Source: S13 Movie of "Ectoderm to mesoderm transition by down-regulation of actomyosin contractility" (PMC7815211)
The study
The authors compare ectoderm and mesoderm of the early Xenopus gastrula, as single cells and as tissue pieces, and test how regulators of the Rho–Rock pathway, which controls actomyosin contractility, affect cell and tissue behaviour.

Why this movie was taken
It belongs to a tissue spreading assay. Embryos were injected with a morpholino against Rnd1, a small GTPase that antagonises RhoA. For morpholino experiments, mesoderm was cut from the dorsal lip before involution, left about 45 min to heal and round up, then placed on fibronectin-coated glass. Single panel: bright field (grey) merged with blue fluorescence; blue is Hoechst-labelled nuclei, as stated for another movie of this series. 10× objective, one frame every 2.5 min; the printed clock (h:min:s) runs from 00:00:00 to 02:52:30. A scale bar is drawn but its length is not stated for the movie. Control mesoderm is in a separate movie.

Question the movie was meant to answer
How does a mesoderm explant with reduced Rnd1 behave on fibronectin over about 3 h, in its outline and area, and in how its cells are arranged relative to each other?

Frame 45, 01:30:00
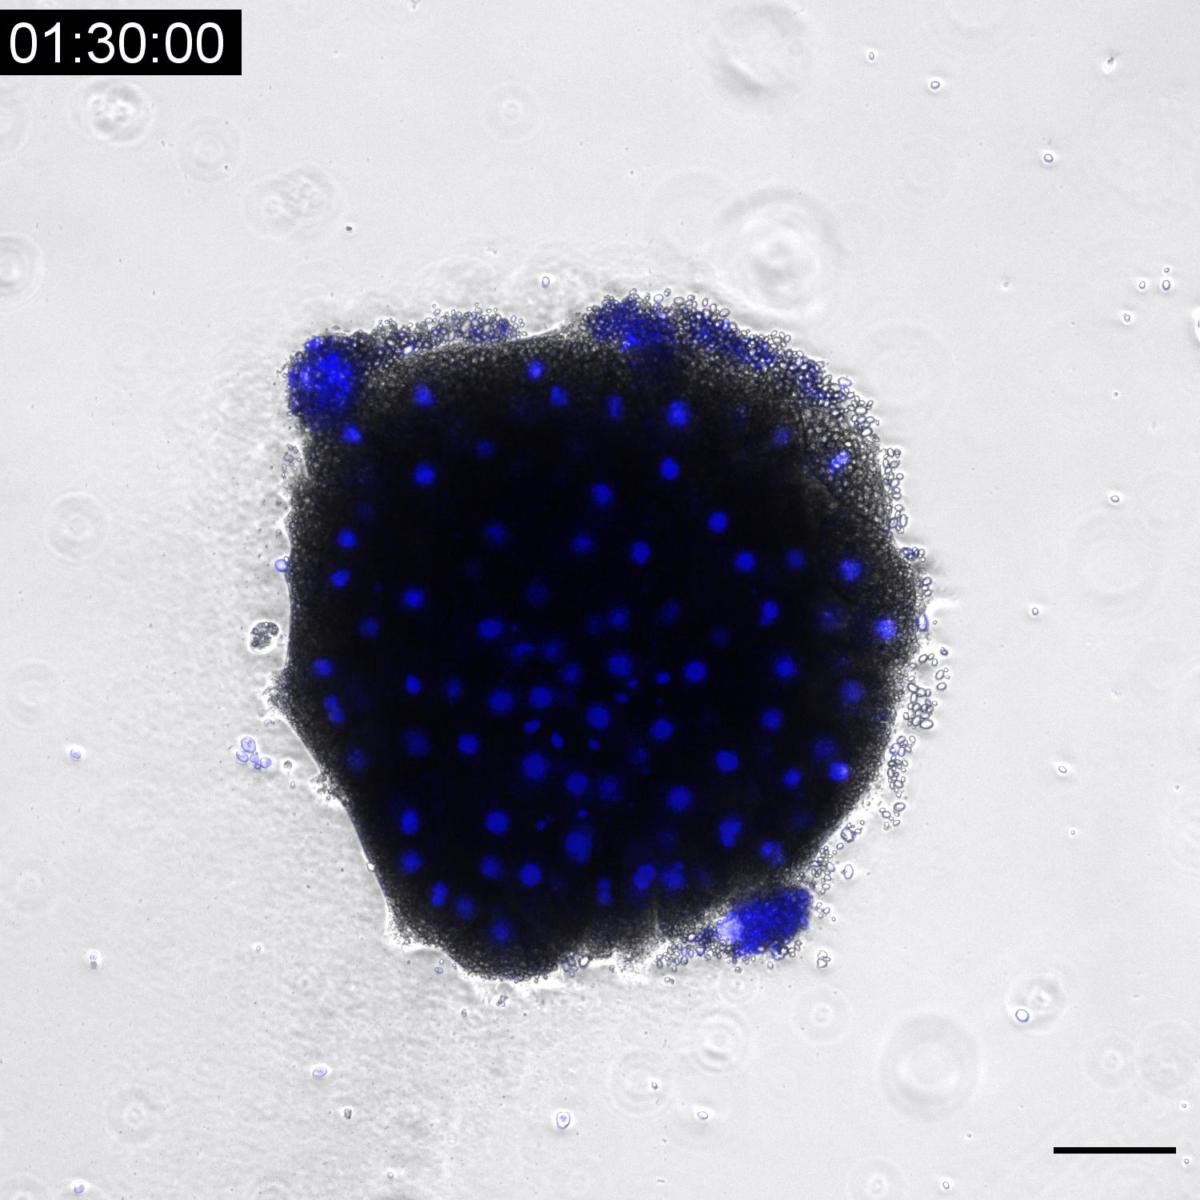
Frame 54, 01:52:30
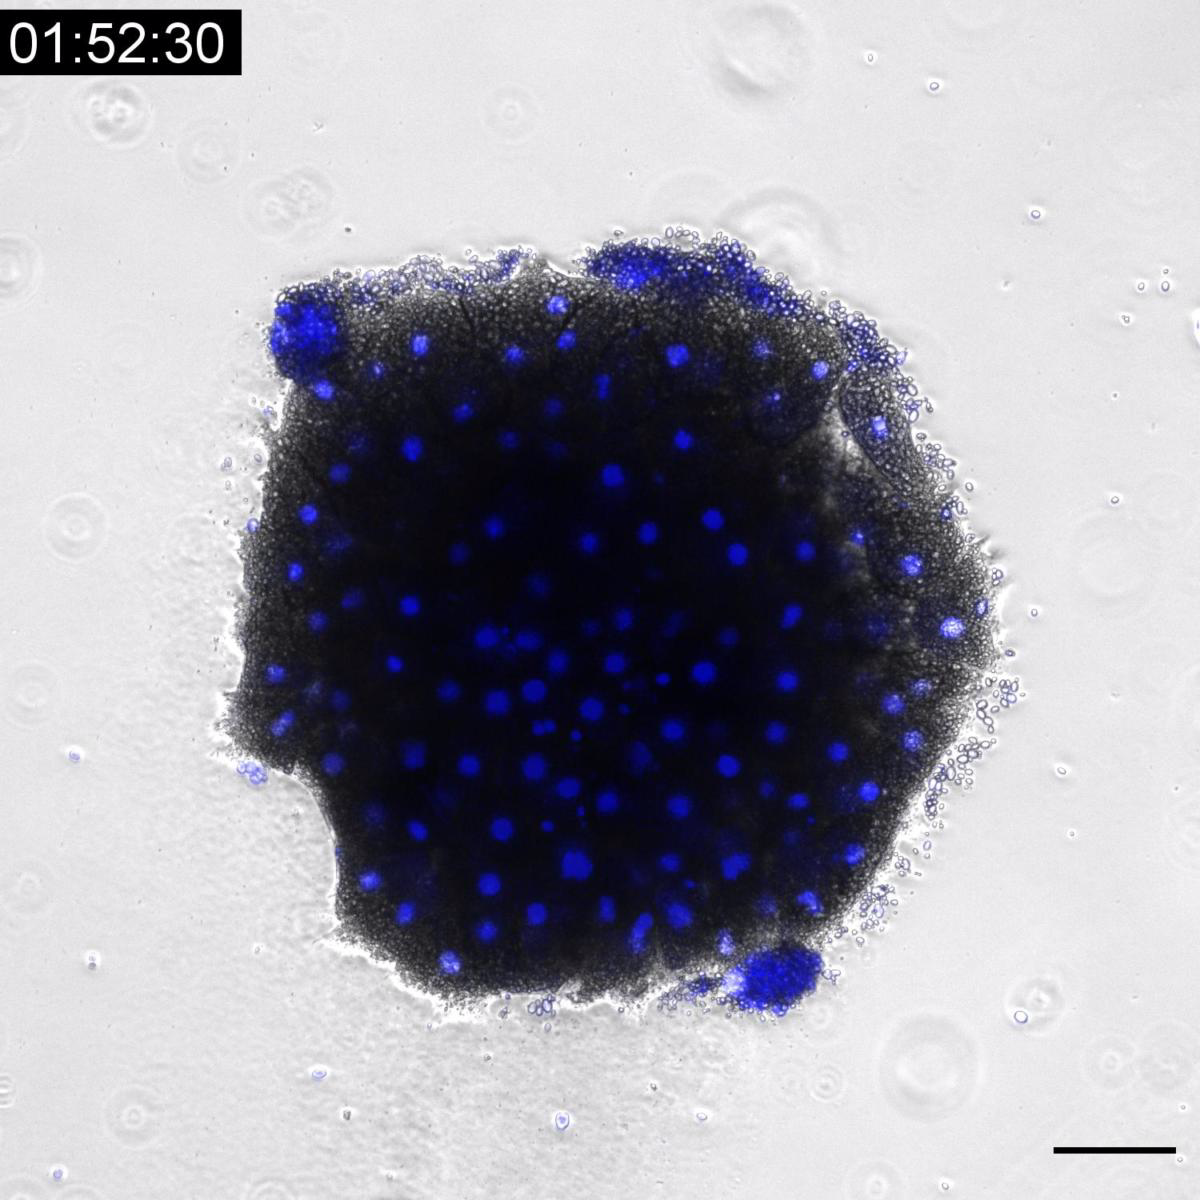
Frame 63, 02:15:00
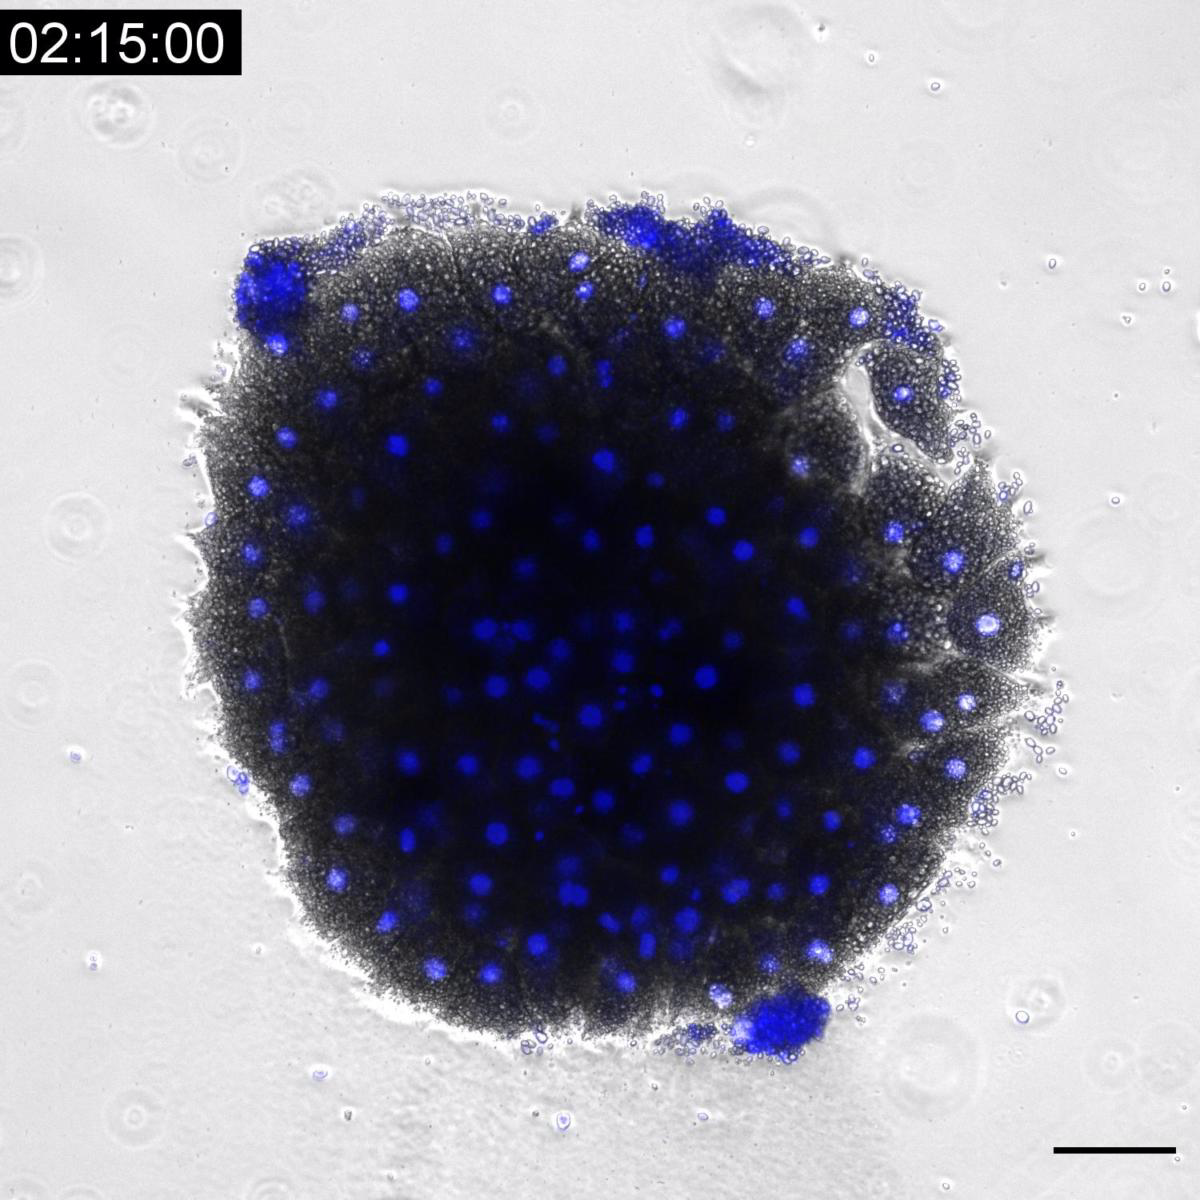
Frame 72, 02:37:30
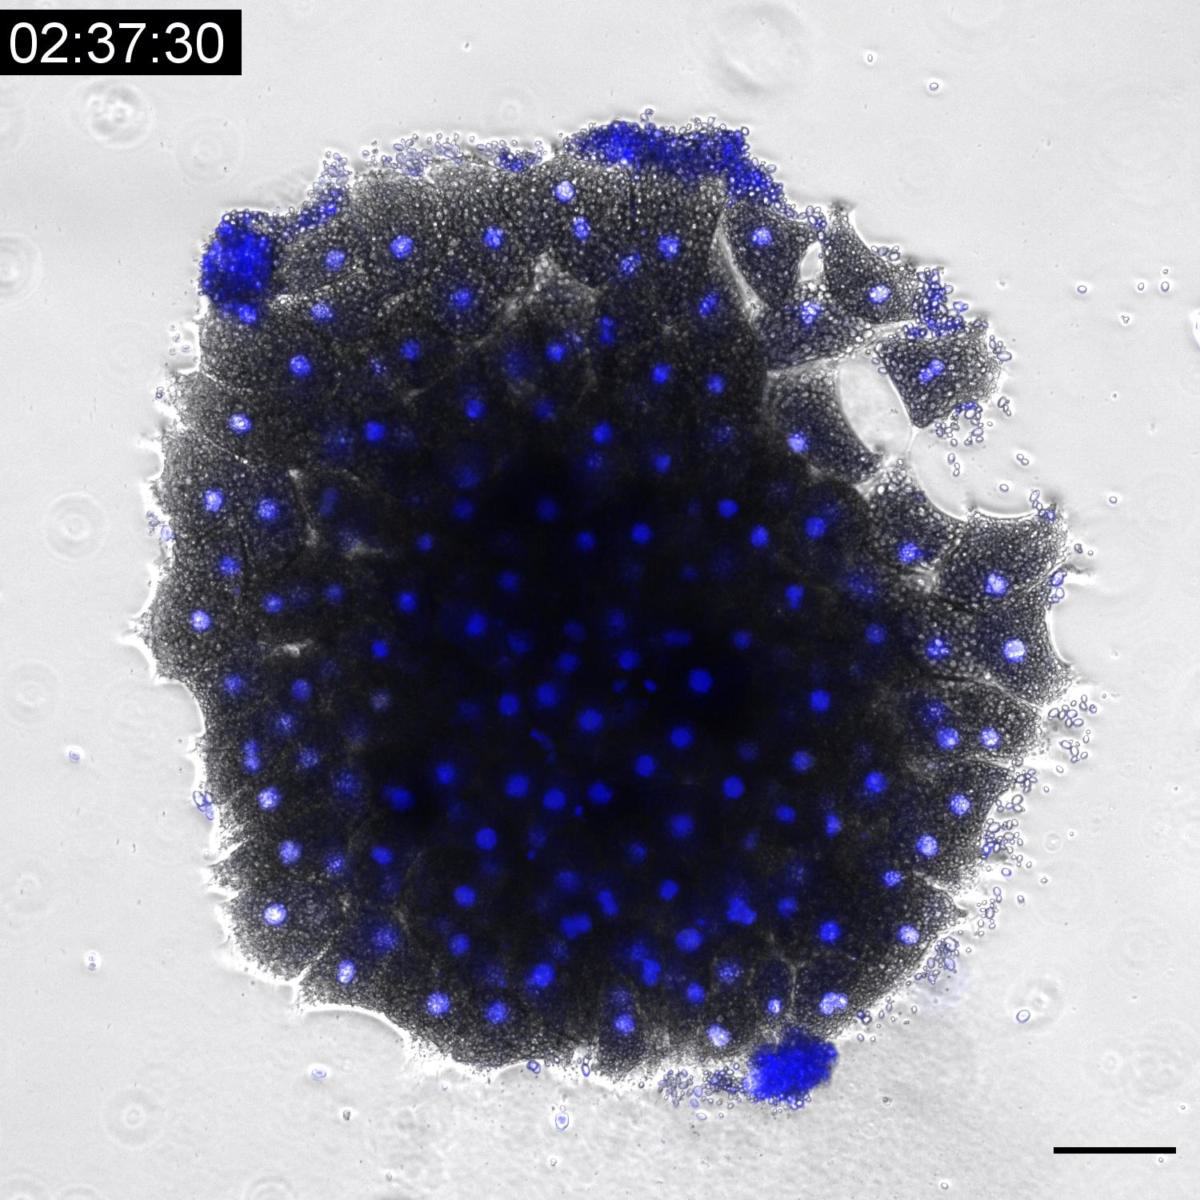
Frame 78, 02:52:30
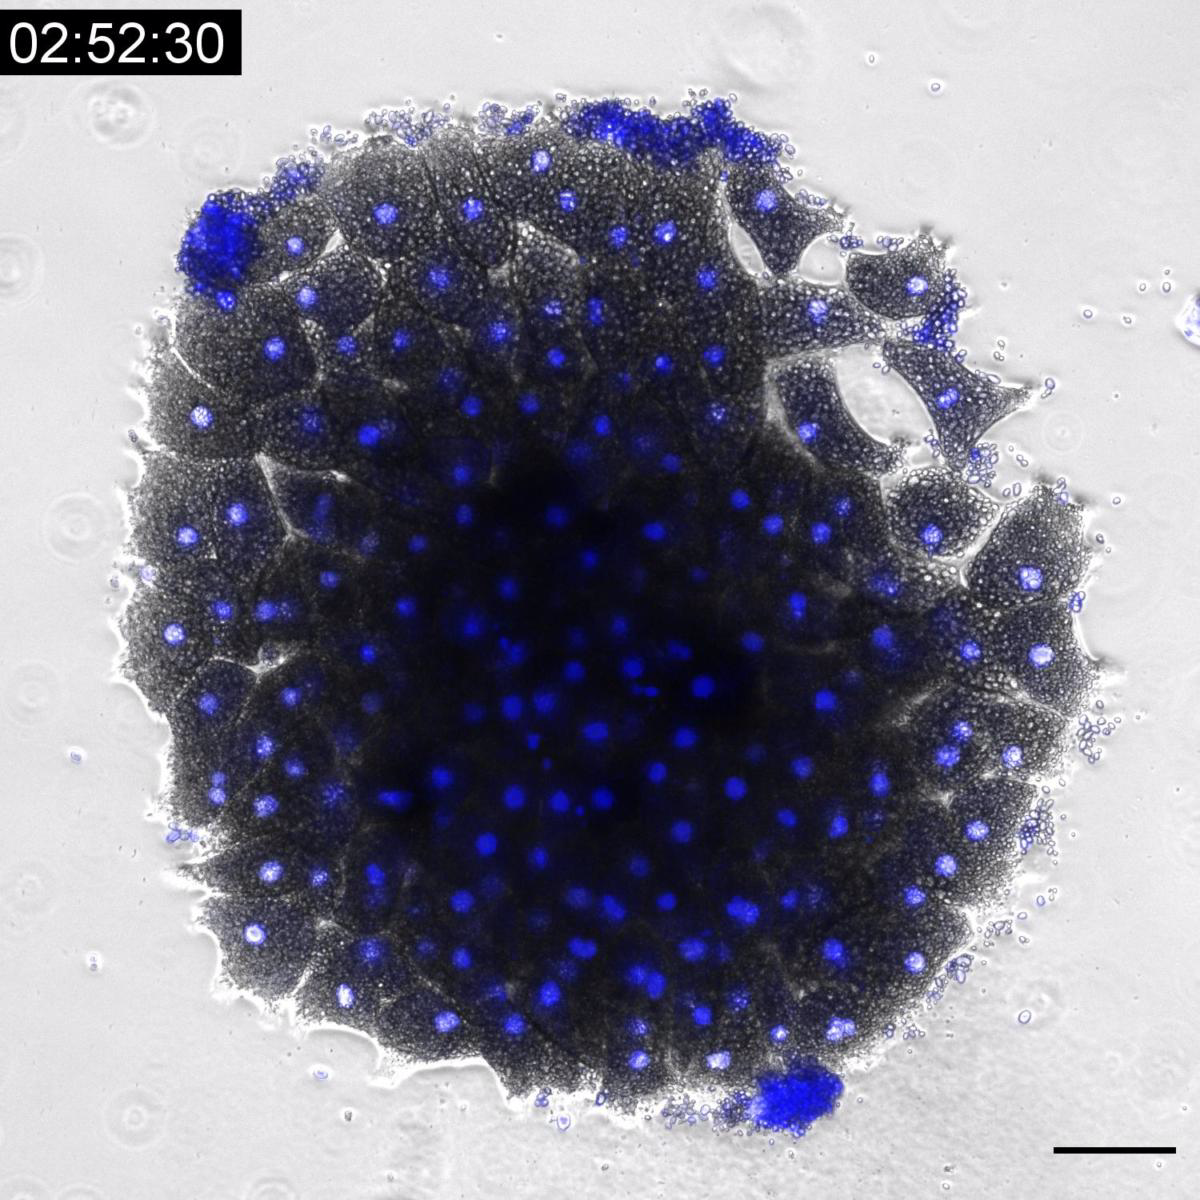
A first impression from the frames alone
Cells separate stepwise and then partly reconnect inside a spreading rim. Seen: a translucent strip forms behind one elongated marginal cell by 01:52, bare substrate opens in it from about 02:10, and the outer bridge breaks at about 02:25 to make a bay. From about 02:45 the marginal cell extends processes and the gap is closed off again and begins to shrink. A second hole and a slit open nearby, and the slit later narrows. Most of the rim stays a sheet. Inference: the cells lose contacts under traction but can still rebuild them, so this looks more like local overload than a general loss of adhesion. A brighter strip before the hole suggests that cell bodies thin before the contact fails.

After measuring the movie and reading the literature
Gaps in frog tissue open, then partly rejoin
In one piece of frog mesoderm lacking Rnd1, three gaps opened at one edge and none closed before the film ended, though at one of them two cells that had drawn apart to a thin thread moved back into broad contact; gaps also formed, and one closed, in Rock-inhibited mesoderm without the morpholino.

What could not be tested comes first: there is one Rnd1-morphant explant, no force or cadherin signal, and no control that spread as far. The cause of the gaps is therefore inference.

The separation is real. In the upper right rim a smooth bright strip appears behind one marginal cell; the brightest value along the line to the next inner nucleus rises from 78 to 193 between frames 48 and 54. Bare substrate appears at frames 60-61, and the bare area grows to about 5,700 pixels by frame 76. A spike joining the marginal cell to its lower rim neighbour is lost between frames 66 and 67. Two further gaps open nearby.

The return is smaller than the first reader's title suggests. None of the three gaps closed. A second bridge, to a lower inner cell, outlived the spike and thinned to a thread at frames 70-73. At frame 72 its upper half is above noise and its lower half is not, so whether it broke is undecided. The marginal cell then turned back: its distance to that neighbour rose from 93 to 183 pixels and fell to 133, and the cell bodies met broadly. Bare area fell 21-25% in the last two intervals at all six threshold settings, but the watershed outline shows no net fall over frames 75-78, so part of the change is lamellae covering substrate.

Local overload versus general loss of adhesion is not a forced choice. Gaps in one sector favour local failure. Yet the authors measured weaker adhesion of morphant cells to cadherin and fibronectin, and weakly adhesive cells can touch again. Thinning of cell bodies is not shown.

The useful comparison is one Rock-inhibited explant without the morpholino. Of four gaps followed there by eye, one closed completely, one narrowed, one broke outward and one stayed open. Opening and closing is thus not peculiar to Rnd1 loss. The control had no enclosed hole at up to 2.2-fold area; the first holes here came at about that area, which argues weakly against spreading alone.

The paper reports loss of cohesion and pictures these holes in S8 Fig C. The passages read do not describe the thread or renewed contact. I judge this an ordinary, partly reversible separation in a motile sheet: a small addition, at one site, to a reported phenotype.

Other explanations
1. General adhesion weakness from Rnd1 loss (the authors' reading). For: adhesion assays, 15 explants in 3 experiments; no enclosed hole in control S11. Against as sole cause: gaps in one sector, and also in Y27632 mesoderm. About 50% that it contributes; not exclusive with the main explanation.
2. Gaps follow from far spreading and thinning alone. For: the two mesoderm movies with holes reach 3.1- and 5.3-fold area; ShiMO 1.5. Against: control reached 2.2-fold without a hole, while the first holes here appear at about 2.2-2.3; Y27632 had none by the detector at 3.6-fold. About 25%; one explant each.
3. Local damage or debris from dissection. For: debris lies on that rim throughout. Against: other debris patches show no hole. About 15%.
4. Optical artefact or cells joined above the hole. Hole mean grey 217-223 against 230 background, debris visible inside: a thick cell layer is excluded, a thin clear membrane is not. Under 10%.
5. Control-like contraction. S11 has edge bays that retract and refill, but no enclosed holes. About 10%.

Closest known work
Nearest, opened: PMC7815211 (source). Same explant and gaps, loss of cohesion reported; left as new is only the time course at one site: strip, hole, spike loss, thread, renewed broad contact.
PMC11360141 (opened at keyword passages): model of Xenopus mesendoderm, leaders pulling attached followers; same traction setting, passages read do not treat gaps opening and healing between cells.
Abstract only, not opened: PMC2791867 (FLRT3 lowers cadherin adhesion and causes cell dissociation in Xenopus; different molecule); PMC13469578 (persistent spontaneous holes in MDCK monolayers, a model); PMC3053312 (crawling cells close wounds without purse strings). Searches for a Trichoplax tissue-fracture paper found none.

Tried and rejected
Fixed-threshold hole area at f72-74 leaked outside at all six settings. Watershed area jumped at f76 and shows no net fall from f75 to f78; it is reported as evidence against shrinkage of the opening. Tracking of the lower right marginal nucleus stuck after f66 and was discarded. Late drift estimates invalid. The cross-movie hole detector found the known holes here and several in Y27632, but missed one Y27632 gap after it leaked (f70) and hit interstices in Shirin ectoderm and one spot in ShiMO; the zero count is also supported by eye in the control. Traction, cadherin, cell height and a second Rnd1MO explant could not be tested.

